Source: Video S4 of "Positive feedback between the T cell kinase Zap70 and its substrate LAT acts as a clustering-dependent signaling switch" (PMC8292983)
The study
The authors use blue light to bring together two T cell signaling proteins, the kinase Zap70 and its membrane-localized substrate LAT, in fibroblasts, which lack the T cell receptor. Two matched constructs differ by one point mutation: one is designed to form clusters, the other one-to-one pairs.

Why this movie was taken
It shows live NIH 3T3 mouse fibroblasts, serum-starved for 2 h, that carry (if the match is right) the pairing-only construct, iLID-Only, whose clustering domain is light-insensitive. Three grayscale confocal panels show the same field. Left: TagRFP-tagged Zap70. Middle: ErkKTR, a reporter that leaves the nucleus when Erk is active. Right: GCaMP6f, brighter when calcium rises. Frames are 15 s apart for 15 min; the clock appears to be hours:minutes. The blue bar appears to mark illumination. Zap70 contrast may be rescaled when light starts. The scale bar length is not given for the movie (20 µm in the related figure).

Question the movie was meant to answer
What happens to Zap70 location, Erk reporter location and calcium signal under blue light in these cells?

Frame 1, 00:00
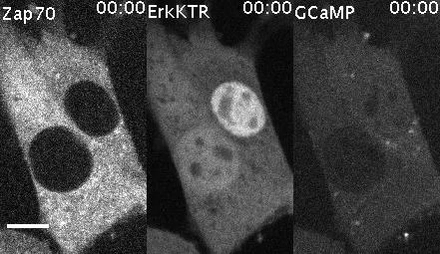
These fibroblasts carry a transplanted piece of T cell signaling. In T cells, an engaged receptor recruits Zap70, which phosphorylates LAT at the membrane. Phospho-LAT then gathers Grb2/SOS, which drives Ras-Erk, and PLCγ1, which makes the IP3 that releases stored calcium. Fibroblasts have no T cell receptor but do have much of this downstream machinery, so light can stand in for the receptor. In iLID-Only cells, blue light should uncover iLID's binding site and pair Zap70 with LAT one-to-one, without clustering. The test is whether pairing alone is enough to signal.

At the start, Zap70 is cytosolic: it fills the cytoplasm, stays out of both nuclei and forms no continuous rim at the cell edge, so little of it appears to be bound to LAT. Erk activity is uneven. One nucleus holds ErkKTR strongly, meaning low Erk activity, while its neighbor is only slightly brighter than its cytoplasm, suggesting some residual activity despite starvation. The nuclei probably belong to two closely apposed cells, since a shared cytoplasm should equalize them, but no border is clear. GCaMP6f is dim throughout, consistent with resting calcium; its few small puncta are probably vesicles or aggregated reporter. No illumination bar is present, so this is the pre-stimulus baseline, although exciting GCaMP itself may deliver some blue light.

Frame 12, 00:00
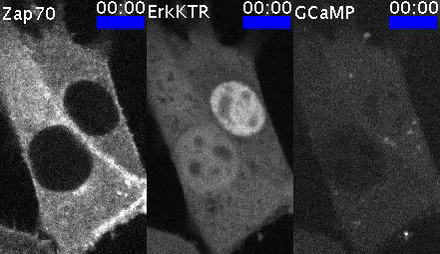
Blue light has begun pairing Zap70 with LAT, pulling the kinase out of the cytosol onto membranes within about one 15 s frame. Zap70 now outlines cell edges and stands about twice as bright as the cytoplasm along the shared border, a local redistribution that contrast rescaling alone could not produce. This speed fits iLID opening within seconds and its diffusible partner being captured at the membrane. The newly outlined border between the nuclei supports two apposed cells, which explains their unequal Erk activity. The border outshines the upper cell's outer edge, as expected where two LAT-bearing membranes lie together, but the lower cell's free edge beside the corner is at least as bright. That single membrane is probably sloped or ruffled there, so brightness alone does not count membranes. Zap70 also gathers in a patch beside the lower nucleus and a few spots, probably where LAT sits on internal membranes rather than in signaling clusters.

Downstream, nothing has visibly responded: ErkKTR keeps the same nuclear pattern in both cells and GCaMP6f stays dim. Recruitment thus precedes any detectable signal, but it is too early to call pairing silent, since ErkKTR export usually takes minutes.

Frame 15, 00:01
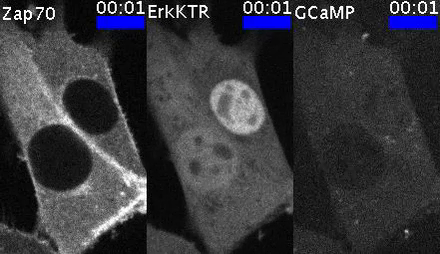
Zap70 keeps accumulating at the membrane over these 45 s, but more gradually than in the first jump, as if pairing were approaching a balance between binding and release. The border between the cells sharpens into a more continuous line, rising from about 2 to 2.5 times the cytoplasm, and the outer edges stand out more clearly. The adjoining cytoplasm dims, as expected if membranes are drawing down the cytosolic pool. Plenty of Zap70 remains in the cytoplasm, perhaps because LAT sites are limiting. Near the cell corner, two small spots give way to one, which then holds its place. That fits a tethered or slow vesicle, but motion alone does not exclude a small local assembly.

Membrane-bound Zap70 still produces no visible output. GCaMP6f stays dim in both cells, giving no sign of PLCγ1-driven calcium release, although in T cells calcium can rise within tens of seconds of receptor engagement. ErkKTR holds its unequal nuclear pattern, so Erk activity has not detectably changed in either cell. That silence is not yet decisive for the slower Erk readout.

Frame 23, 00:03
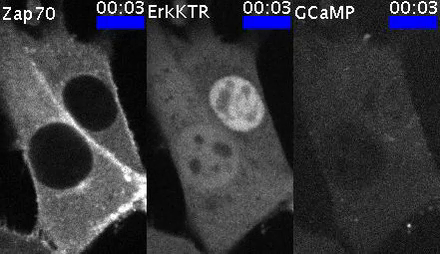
Zap70-LAT pairing now looks close to steady state. Over roughly two minutes, the cell border and outer edges keep their Zap70 with little further gain, while much of the kinase stays cytosolic. Continued light probably holds a balance between iLID capture and release. The cytosolic Zap70 remains smooth and gathers into no widespread puncta, as expected for one-to-one pairing; the lone spot near the corner stays in place and loses about half its contrast. Beside the lower nucleus, the diffuse Zap70 patch tightens into a narrower crescent without clearly gaining kinase. That fits LAT on Golgi or recycling membranes, where much of the LAT in T cells resides [PMC7916135], but there is no organelle marker to confirm it.

Sustained recruitment still does not switch on the downstream pathways. GCaMP6f stays dim in every frame, and the faint puncta inside the upper cell fade, probably by bleaching, so the usual window for a fast PLCγ1 response is passing without a calcium rise, although 15 s sampling could miss a very brief one. ErkKTR remains strongly nuclear in the upper cell and only slightly nuclear in its neighbor, so both appear to keep near-baseline Erk activity. With about three minutes of light, this silence is becoming more informative, but slower Erk activation remains possible.

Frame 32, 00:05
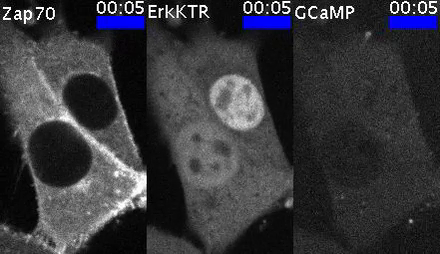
The fibroblasts keep Zap70 on their membranes without further gain, so pairing seems to have plateaued while membranes carrying the complex keep moving; along the lower cell's free edge the contrast with the cytoplasm even eases slightly. Near the cell corner, a bright Zap70 bulge on the shared border pulls away late in the interval and becomes a compact spot, with a dimmer companion, just inside it. This suggests a vesicle, perhaps endocytic, carrying LAT-bound kinase, though it could be a membrane fold seen in cross-section. The crescent beside the lower nucleus loosens into a broader patch, so its earlier tightening was not steady accumulation; a mobile Golgi or recycling compartment remains plausible. A thin Zap70-bearing process also appears along the free edge, probably a filopodium or retraction fiber.

Neither pathway answers: GCaMP6f stays dim, and ErkKTR keeps its strong nuclear signal in the upper cell and weaker one in its neighbor. The calcium silence is now the stronger evidence. In the paper's companion movie that probably shows the clustering construct, the first cell's GCaMP6f jumps at just under 3 min, whereas its nuclei start to lose ErkKTR only after about 6 min. Silence in Erk at five minutes could therefore still be delay.

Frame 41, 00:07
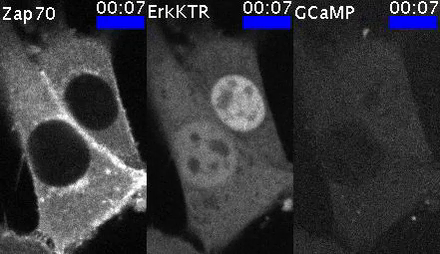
The fibroblasts keep Zap70 paired with LAT while membranes carrying the pair continue to traffic. The shared border and free edges hold their Zap70. Of two discrete spots near the cell corner, one drifts steadily along the border into the cell, while the other stays almost where it was. The steady drift favors a vesicle over a membrane fold, though its endocytic origin is still a guess. The patch beneath the lower nucleus spreads into a band hugging the nuclear edge, and a fainter Zap70 arc builds up over the far side of the upper nucleus, as a Golgi or recycling compartment carrying LAT could do in each cell. The cells also remodel: the ragged lower free edge smooths, and a rounded lobe lies outside the corner, possibly a bleb or a piece of neighboring cell. Without an unlit comparison, this motility cannot be credited to Zap70.

Neither output follows. GCaMP6f remains dim, and neither nucleus exports ErkKTR. The upper cell stays strongly nuclear, and the lower nucleus edges up relative to its cytoplasm, from about 1.4 to 1.5, the opposite of Erk activation. Mere delay is becoming less likely, so one-to-one recruitment looks insufficient here, probably because the pairs yield too little phosphorylated LAT, which this movie does not measure.

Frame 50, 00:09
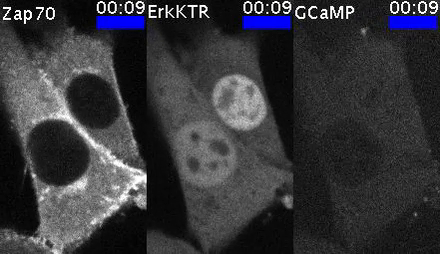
The fibroblasts keep Zap70 bound at the membrane under continued light, while the membranes carrying it go on remodeling. Inside the cell corner, the spot that had drifted inward fades, its neighbor persists nearly in place, and two other bright spots stand out near the lower cell's opposite edge. This turnover fits vesicles that move, fuse or leave the focal plane, and there is no spread into widespread clusters. Beside the lower nucleus, Zap70 gathers from a spread band into a compact patch at one side, again consistent with a mobile Golgi or recycling compartment. The free edge that had smoothed turns patchy, with a short Zap70 streak reaching inward, and the upper part of the shared border becomes beaded. Both probably reflect membrane folding or ruffling rather than new recruitment.

GCaMP6f stays dim and ErkKTR is not exported from either nucleus, even as the cells move. The lower nucleus instead keeps gaining on its cytoplasm, as if its residual Erk activity were falling. The upper cell is the stronger test of activation: its Erk starts low, so there is ample room for reporter export, yet its nucleus still holds about 2.5 times its cytoplasm after more than nine minutes.

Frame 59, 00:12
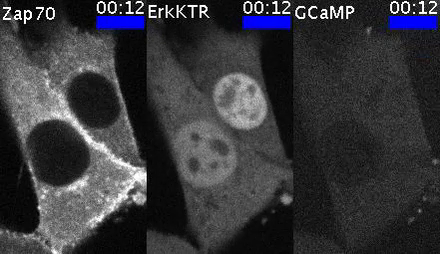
The fibroblasts hold Zap70-LAT pairing on their membranes, while the membranes carrying it keep rearranging. Along the shared border, a broadened stretch condenses into a bright knot that later flattens back into the line. This is more like two apposed membranes folding and straightening than a lasting signaling cluster. Zap70 beside the lower nucleus thins from a patch into a crescent, and small cytoplasmic spots come and go, as expected for mobile internal membranes.

Outside the corner, small rounded bodies multiply along the free edge, some visible in more than one reporter. They are probably shed blebs or autofluorescent fragments. Because these GCaMP puncta lie outside the cell, they are not calcium events.

The cell bodies show no GCaMP rise. The upper nucleus still holds far more ErkKTR than its cytoplasm, and the lower nucleus continues to gain ErkKTR, now about 1.6 times its cytoplasm. After nearly 12 minutes pairing has not detectably activated Erk; in the lower cell, Erk activity seems to be falling.

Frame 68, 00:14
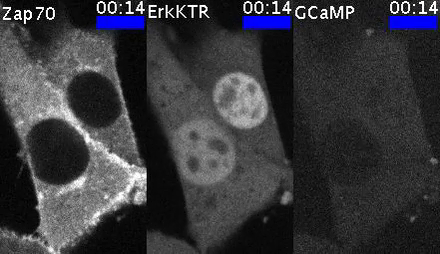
The fibroblasts still hold Zap70 on their membranes after about 14 minutes of light, so lost recruitment does not explain the silence downstream. The shared border and free edges stay outlined, and the cytoplasm forms no widespread clusters. The Zap70 crescent hugging the lower nucleus persists, again as expected for LAT on a perinuclear compartment. Only small surface remodeling continues: the free edge near the corner stays uneven, and one of the small bodies outside it disappears while others remain, perhaps by drifting through focus.

GCaMP6f never rises, and neither nucleus exports ErkKTR; the lower one keeps gaining it, to about 1.7 times its cytoplasm. One-to-one pairing therefore relocates Zap70 without detectable calcium rise or Erk activation here. Zap70 normally needs phosphorylation to become fully active, so isolated pairs may lack the neighbors for trans-phosphorylation, or may not gather enough phospho-LAT to hold SOS and PLCγ1. The paper's companion movies favor the first. In one, probably the clustering construct, calcium jumps and nuclei empty of ErkKTR. In another, probably pairing alone with the Zap70 K362E mutant, the main cells also respond without obvious clusters. If so, pairing can signal once the kinase itself is active. These are different cells, so they do not prove that the two cells here could respond.

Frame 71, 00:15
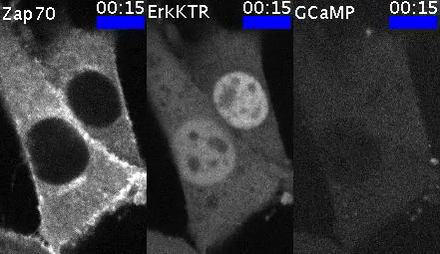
The fibroblasts end the movie in the same state: Zap70 stays paired with LAT, and neither pathway is visibly switched on. Over these last 45 s the kinase still lines the shared border and free edges and the crescent beside the lower nucleus, with no net gain or spread of clusters. Faint cytoplasmic spots near the corner do not last, again more like mobile vesicles than signaling assemblies.

ErkKTR remains strongly nuclear in the upper cell, at about 2.5 times its cytoplasm. In the lower cell it is still at the raised level of about 1.7, against 1.4 to 1.5 before light. Almost 15 minutes of recruitment has thus not activated Erk in either, and the lower cell's residual activity appears to have declined. GCaMP6f stays barely above background. That rules out a large, sustained calcium rise, but a small one could be missed if the reporter is poorly expressed. Recruitment and signaling are thus separated here: bringing Zap70 to LAT is evidently not enough in these two cells, and something beyond pairing, probably clustering that lets Zap70 become active, may be needed.

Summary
Blue light lets iLID pair cytosolic Zap70 with membrane-localized LAT. In T cells, phosphorylated LAT then drives Ras-Erk and PLCγ1-calcium signaling. Before light, these fibroblasts keep Zap70 in the cytoplasm and out of their nuclei. Within about one 15 s frame of illumination, Zap70 lines the cell edges and the border between the two main cells. Border signal climbs to about 2.5–2.9 times the cytoplasm by 1.5–2 min, then eases to about 2.2–2.3 by 00:15, so recruitment is sustained but slightly past its peak. Much Zap70 stays cytosolic. Meanwhile its perinuclear patches change shape, small spots come and go, and the edges remodel.

No activating output follows. GCaMP6f never rises, and neither nucleus empties of ErkKTR. The lower cell does change, in the direction opposite to Erk activation: its nuclear-to-cytoplasmic ErkKTR ratio dips slightly from about 1.45 to 1.4 by 00:03, then climbs steadily to about 1.7 by 00:15. The upper cell's ratio drifts only from about 2.7 to 2.5. Pairing therefore moves the kinase without visibly switching on either pathway.

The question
Zap70 moves from cytosol to membrane (00:00 versus 00:01) and stays there through 00:15. ErkKTR shows no clear export: both nuclei remain brighter than their cytoplasm to the end. The upper cell's fall of about 6% could be bleaching, focus or a very small export. GCaMP6f drifts down slightly, as bleaching would do, and never rises in any frame, so no large or sustained calcium rise is seen; brief or weak ones could be missed.

The movie clearly answers what happens in these cells, but only partly why. Two companion movies help. In the one probably showing the clustering construct, calcium jumps at just under 3 min and nuclei lose ErkKTR between about 6 and 10 min, so fibroblasts in this assay can respond visibly well within 15 min. In another, probably pairing alone with the Zap70 K362E mutant, calcium rises and nuclei empty without obvious clusters. This points to Zap70 activation as the step that pairing alone fails to supply. Construct identities are inferred, and none of this shows that these two particular cells could respond.

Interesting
1. The lower cell's ErkKTR becomes steadily more nuclear from about 00:03 to the end. Its nuclear signal rises while its cytoplasm falls and the neighbor's nucleus dims, which bleaching cannot explain. Its residual Erk activity is probably decaying as starvation continues. Confidence is moderate, since focus and cell shape also shift. Ratios in many lit and unlit cells, with a MEK inhibitor and a non-translocating reporter, would test this.

2. Zap70 also collects beside the lower nucleus from the first lit frame, at nearly twice the cytoplasmic level, and a fainter arc builds beside the upper nucleus by about 00:07. LAT may reside on Golgi or recycling membranes, as in T cells [PMC7916135], diverting kinase from the surface. The accumulation is clear; its identity is a guess. Golgi and Rab11 markers, plus directly tagged LAT, would identify it.

3. The free edge near the corner is a fairly smooth Zap70 band at 00:01 but is serrated by 00:12–00:15, with rounded bodies outside. This could reflect retraction, ruffling or phototoxic stress. The change is fairly clear, its cause is not. A membrane dye in cells lacking Zap70, with and without blue light, would separate these.

